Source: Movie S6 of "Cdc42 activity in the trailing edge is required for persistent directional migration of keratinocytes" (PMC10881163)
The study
The authors use live TIRF microscopy of normal human epidermal keratinocytes (NHEK) on fibronectin-coated glass to ask where the Rho GTPases Rac1, Rho and Cdc42 are active in migrating cells and what Cdc42 does there. For migration, cells were stimulated with EGF for 1 h before imaging.

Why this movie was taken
It compares Cdc42 activity with one of its effectors, MRCKbeta, a kinase known to promote myosin activation. A cell coexpresses two markers. Left panel, false colour (dark purple low, orange to yellow high): Cdc42 activity sensor mCherry-WASP-GBD, a translocation sensor that gathers where endogenous Cdc42 is active. Right panel, greyscale: EGFP-MRCKbeta in the same cell. TIRF shows only signal close to the glass. No drug or siRNA treatment is mentioned for this movie. 3 frames per min; printed clock 00:00 to 12:00 min:sec. Scale bar 10 µm.

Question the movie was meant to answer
Where in the cell are the Cdc42 activity signal and MRCKbeta found over time, and how do the two distributions compare?

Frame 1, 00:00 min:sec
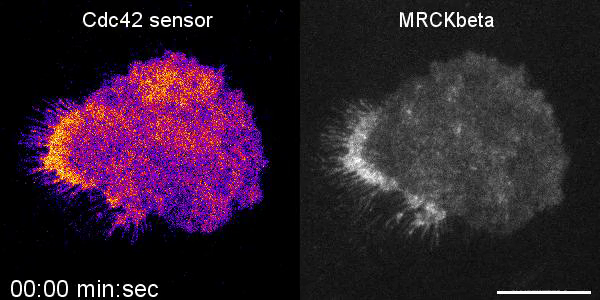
This is a single human keratinocyte, primed by EGF to migrate, and TIRF shows only the membrane and cortex close to the fibronectin. To crawl, the cell must extend one edge while myosin II contracts and frees another. Cdc42 is classically linked to protrusion at the front, but its GTP-bound form also binds MRCKbeta, a kinase that in other work raises myosin light-chain phosphorylation. The WASP-GBD sensor gathers where endogenous Cdc42 is active, so coexpressing the two markers tests whether the kinase sits where Cdc42 is on, and at which end of the cell.

The cell is already polarised. Active Cdc42 forms a crescent a few micrometres deep along one edge, and MRCKbeta is concentrated in nearly the same band. Fine fibres fan out from this edge and carry MRCKbeta and weaker sensor signal. They are probably retraction fibres left by a withdrawing rear, although filopodia at a front could look similar; movement will decide. The opposite margin is broad, gently lobed and low in both markers, as a leading lamella might be.

The match is incomplete: a diffuse sensor patch on one flank has little matching MRCKbeta, while a smaller fibre-bearing corner is relatively richer in the kinase. Active Cdc42 alone may therefore not set MRCKbeta's location, or the flank patch may partly reflect closer membrane contact or more sensor there.

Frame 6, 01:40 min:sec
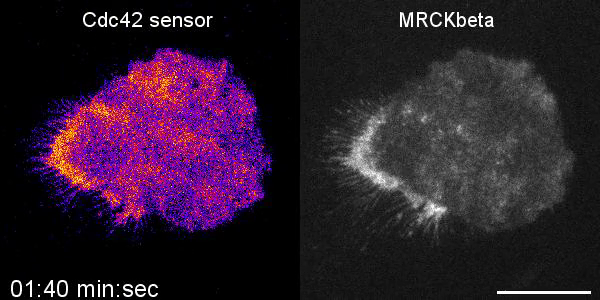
The keratinocyte draws in its fibre-bearing edge by about 1 µm beside the tip and at the corner, while the tip itself gives only about 0.3 µm. This favours reading that edge as the rear. The fibres stay outside at fixed places and many stand out longer, as expected if they remain stuck to fibronectin while the cell body withdraws. At the opposite margin, the shoulder toward the sensor-rich flank advances by about 0.8 µm and the rest by much less, so the whole footprint has shifted by roughly 0.7 µm: slow but clear crawling.

Active Cdc42 and MRCKbeta both stay with the withdrawing edge rather than appearing at the advancing one. Around the tip the MRCKbeta band keeps its width and level, but at the corner scattered kinase has gathered into a compact, brighter focus, perhaps as the cortex there contracts. The sensor has not risen with it and dips slightly along the crescent. Cdc42-GTP probably helps hold the kinase at this cortex, where it could promote myosin contraction, but myosin is not imaged and colocalisation cannot show which protein recruits which.

The sensor patch on the flank persists, somewhat weaker, still without matching MRCKbeta, so the mismatch was not a momentary fluctuation.

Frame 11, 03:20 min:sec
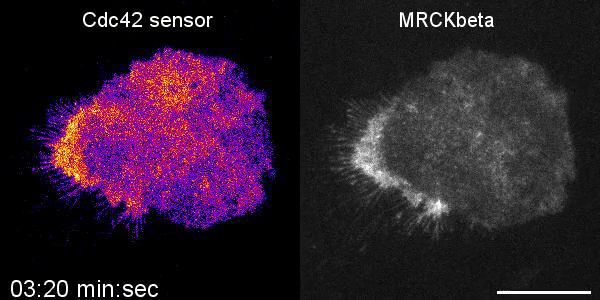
The keratinocyte keeps crawling slowly, with its rear and front moving in the same direction. The fibre-bearing rear has withdrawn by roughly half a micrometre at the tip and at the corner, leaving fibres attached outside it. The opposite margin has spread by up to about a micrometre in places, as a thin lamella. This new lamella is low in both markers, so neither Cdc42 activity nor MRCKbeta visibly builds up where the cell is protruding; Rac1 probably drives that extension, though it is not imaged here.

At the rear, active Cdc42 has recovered from its brief dip and is again bright around the tip. MRCKbeta there neither dipped nor rose with it, and its band is at most slightly wider. The kinase therefore does not follow small, short changes in Cdc42-GTP, perhaps because it is also held by other contacts at the membrane.

The corner still holds the most concentrated MRCKbeta despite only moderate Cdc42 activity. The flank patch, which has not continued to fade, still lacks matching kinase, so another cue probably helps place MRCKbeta.

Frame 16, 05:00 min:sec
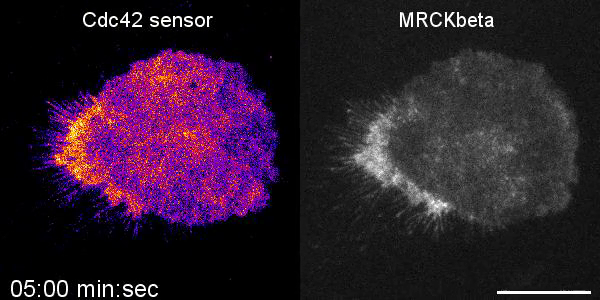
The keratinocyte continues its slow crawl. Its rear edge has drawn in by up to about 0.7 µm on both sides of the tip, but by only about 0.3 µm at the tip itself, leaving longer fibres that still carry MRCKbeta. The middle of the front has gained about half a micrometre, while its shoulder toward the flank has paused.

Active Cdc42 and MRCKbeta move inward with this cortex. The pairing is therefore maintained on a moving edge, as expected if both are continually renewed at the membrane, though turnover is not measured here. Behind the tip, both now reach about half a micrometre deeper into the cell because the inner limit moves faster than the anchored outer edge. The Cdc42 zone is patchier without being weaker on average. MRCKbeta is spread over more area at a slightly lower peak, and remains continuous out to the corner, where it is near its strongest.

The flank patch has shrunk and dimmed slightly without a matching MRCKbeta change. A modest sensor rise has appeared at one front corner, while faint MRCKbeta along the rest of the front has little matching sensor. Both markers also share a weak central haze, perhaps from closer membrane contact or cytoplasmic probe. None of these approaches the rear enrichment.

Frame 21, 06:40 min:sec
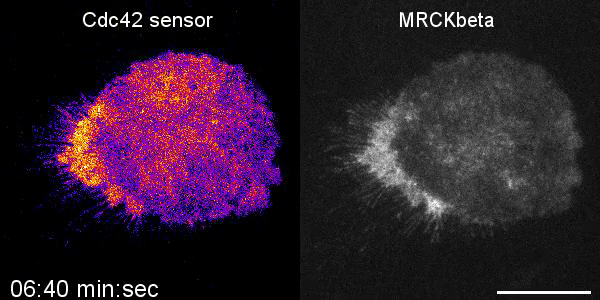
The keratinocyte is still pulling in its rear, by about half a micrometre, while its front creeps forward by only about 0.2 µm. Along the rear toward the kinase-rich corner, active Cdc42 has resolved into separate clumps on small scallops of the edge, where fibres remain attached. Probably cortical tension draws the membrane in between adhesion points, though neither force nor adhesions are imaged.

The Cdc42 zone at the rear is a little brighter at this moment, but it was duller 20 seconds before, so this is better read as a flicker than as a new rise in activity. MRCKbeta has spread deeper behind the tip and is at its softest there, while the corner stays bright. The two thus share a location without matching in level, perhaps because kinase binding is limited by something besides Cdc42-GTP.

The flank patch widened and brightened before partly settling, so its earlier dimming was a fluctuation, still without matching MRCKbeta. Small MRCKbeta clusters came and went under the cell centre; one briefly coincided with a sensor rise, but the one remaining now has no clear sensor counterpart.

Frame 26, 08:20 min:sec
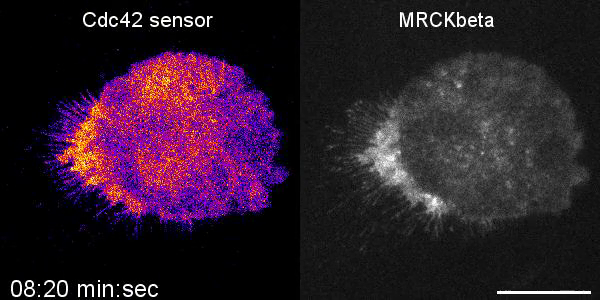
The keratinocyte draws in the rear shoulder nearer the sensor-rich flank by roughly half a micrometre, while the pointed rear tip barely moves and fibres there stay outside the body. The tip is probably still anchored to fibronectin, so retraction is uneven. At the front, one small lobe pushes out by somewhat more than half a micrometre. It is low in active Cdc42 and carries only faint MRCKbeta, so even this local protrusion lacks the rear's enrichment.

Active Cdc42 and MRCKbeta remain paired along the withdrawing rear. The sensor clumps toward the corner dimmed and then recovered as a more continuous strip, while MRCKbeta stayed concentrated at the corner throughout. Its band now looks more compact and brightest at the tip and corner, perhaps as the cortex gathers.

The flank patch fluctuates but persists. A few small MRCKbeta puncta now lie within it, slightly softening the earlier mismatch, though they do not fill the patch. Similar puncta stand out under the cell centre, so sharper focus or closer membrane contact could contribute.

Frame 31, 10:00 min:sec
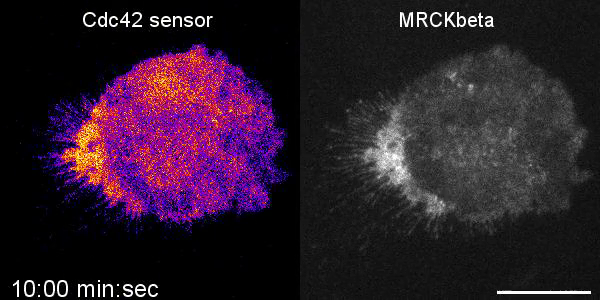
The keratinocyte keeps its rear zone while its protrusive activity shifts along the margin. A ruffled lobe has pushed out by roughly half a micrometre or more beyond the sensor-rich flank, toward the front, while the lower front has pulled back by a similar amount and its earlier lobe has thinned to a short spike. Local protrusions are therefore short-lived. The new lobe has moderate sensor signal but only faint MRCKbeta, so some Cdc42 activity may accompany protrusion without gathering much kinase.

At the rear, the body edge has drawn in by only about 0.3–0.5 µm, and both markers are strongest around the tip. A small gap, present since about 08:40, sits inside the band at nearly the same place in both. Cdc42-GTP and MRCKbeta may be lost there together, or the membrane may have lifted off the glass.

MRCKbeta at the corner has faded steadily, losing more than a third of its peak, while sensor there has hardly changed and kinase around the tip has risen. The kinase is thus shifting along the rear without a matching change in Cdc42 activity. The flank patch flared at about 08:40 and partly settled; MRCKbeta puncta rose within it too, so the mismatch there narrowed briefly. Puncta also persist under the centre.

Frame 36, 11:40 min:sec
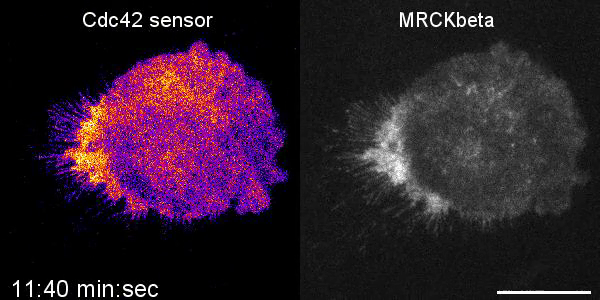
The keratinocyte remains polarised, but its rear has practically stopped retracting: the body edge holds still at the tip and shifts by no more than a few tenths of a micrometre on the shoulder. Active Cdc42 nevertheless rises along the rear to its brightest level so far, at 11:20 and 11:40, mostly at the tip and in a clump on the shoulder nearer the sensor-rich flank. MRCKbeta grows on that shoulder too. Strong Cdc42 activity and kinase are therefore not enough to keep the edge moving; adhesion may be resisting, though it is not imaged.

The small gap persists in both markers, so either local loss of both or membrane lifted off the glass could still explain it. MRCKbeta at the corner recovers only in part, over steady, moderate sensor signal.

The flank patch strengthens, then contracts to a smaller core. Its MRCKbeta puncta give way to fainter, scattered short structures, and those under the centre appear and fade, perhaps on vesicles or transient cortical assemblies. At the front, the earlier spike becomes a blunt lobe and a neighbouring lobe gains moderate sensor but little kinase.

Overall, active Cdc42 and MRCKbeta share the rear for nearly 12 minutes. This fits Cdc42 supporting contraction there, but Cdc42 activity elsewhere does not suffice to concentrate MRCKbeta.

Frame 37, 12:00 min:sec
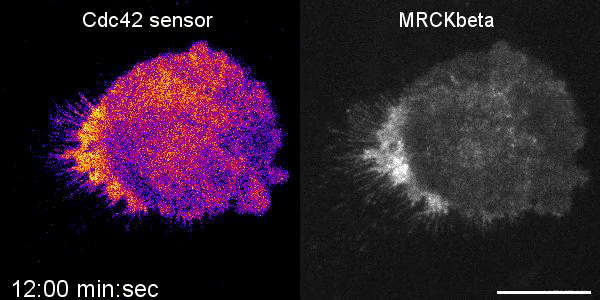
The keratinocyte does not visibly retract in these last 20 seconds, and its front gains no more than about 0.1 µm, yet both markers are still rearranging inside the shared rear zone. Active Cdc42 falls back from its recent high by about a tenth at the tip and on the shoulder nearer the sensor-rich flank, while a clump toward the corner brightens. MRCKbeta dims at the tip as well, but holds on the shoulder and continues to build into a bright focus between the tip and the corner, where the sensor does not rise. The two therefore agree at the tip and part elsewhere. Local binding or cortical gathering probably adjusts MRCKbeta there, though one frame could be ordinary fluctuation.

In the flank patch, sensor signal persists while the kinase weakens and most of the short MRCKbeta structures are gone, leaving a few puncta. Their loss within 20 seconds, while Cdc42 activity persists, suggests they are transient assemblies or vesicles leaving the thin TIRF layer, rather than kinase stably held by Cdc42-GTP.

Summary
This EGF-primed keratinocyte crawls slowly by withdrawing a fibre-bearing rear and extending a broad, lobed front. At 00:00, active Cdc42 and MRCKbeta already share a rear crescent a few micrometres deep. By 12:00 the rear body edge has drawn in by about 2–3.5 µm and parts of the front have advanced by about 1–2 µm, while fibres stay at fixed places outside the rear, probably still attached to fibronectin. Movement is fastest in the first 100 seconds and slows steadily; the rear has almost stopped after 10:00. The shared zone moves inward with the cortex, so both markers are probably renewed there.

Within it, levels vary separately. From about 05:00 both reach deeper behind the anchored tip; the MRCKbeta band there roughly doubles in depth. Sensor brightness mostly flickers by a few per cent, then peaks at 11:20–11:40, when retraction has already stalled. MRCKbeta gathers at the corner until about 05:40, loses more than a third of that peak by 10:00 and recovers partly, while it grows around the tip.

In other work, MRCK binds Cdc42-GTP and promotes myosin activation, and MRCKbeta was found at the leading edge of migrating kidney cells [PMC3940853], so its rear position here is notable. Cdc42 probably supports rear contraction, but neither myosin nor force was imaged.

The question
Active Cdc42 and MRCKbeta are both most enriched at the rear throughout, clearest at 00:00, 03:20, 06:40, 10:00 and 12:00. Neither forms a comparable zone at the front, although front lobes sometimes carry moderate sensor signal. The overlap is strong but incomplete: a flank patch has active Cdc42 with little MRCKbeta for the first 7 minutes and only modest kinase later, a rear corner has strong MRCKbeta over moderate Cdc42 activity (03:20), and levels within the band do not always match.

The movie answers the localisation question clearly for this cell. It answers only partly how the two are related, because it cannot show recruitment or function, and no membrane marker corrects for contact with the glass.

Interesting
1. The flank patch keeps Cdc42 active while concentrating little MRCKbeta, apart from puncta that come and go, notably around 08:40. Cdc42 may act there through another effector, or a second cue may be needed to hold the kinase. The mismatch is fairly certain, its cause is not. Adding a membrane marker, imaging other effectors, and testing MRCKbeta lacking its Cdc42-binding or membrane-binding domains would help.

2. Active Cdc42 breaks into clumps on scallops at the fibre bases (06:40, 12:00). Adhesion and tension may pattern Cdc42 activity locally, or the clumps may reflect uneven membrane contact. I am moderately sure of the pattern and unsure of the cause. Paxillin and membrane imaging, with acute myosin inhibition, could separate these.

3. A zone low in both markers lies just inside the rear band. It is present early behind the tip and deepens toward the corner from about 06:40, until both fall to roughly two-thirds of the cell-centre level. A small gap low in both also persists within the band from about 08:40. These may mark limits on Cdc42 activation, or membrane lifted off the glass. The second is a serious possibility. Interference reflection imaging, a membrane marker, and imaging of Cdc42 GEFs and GAPs could decide.

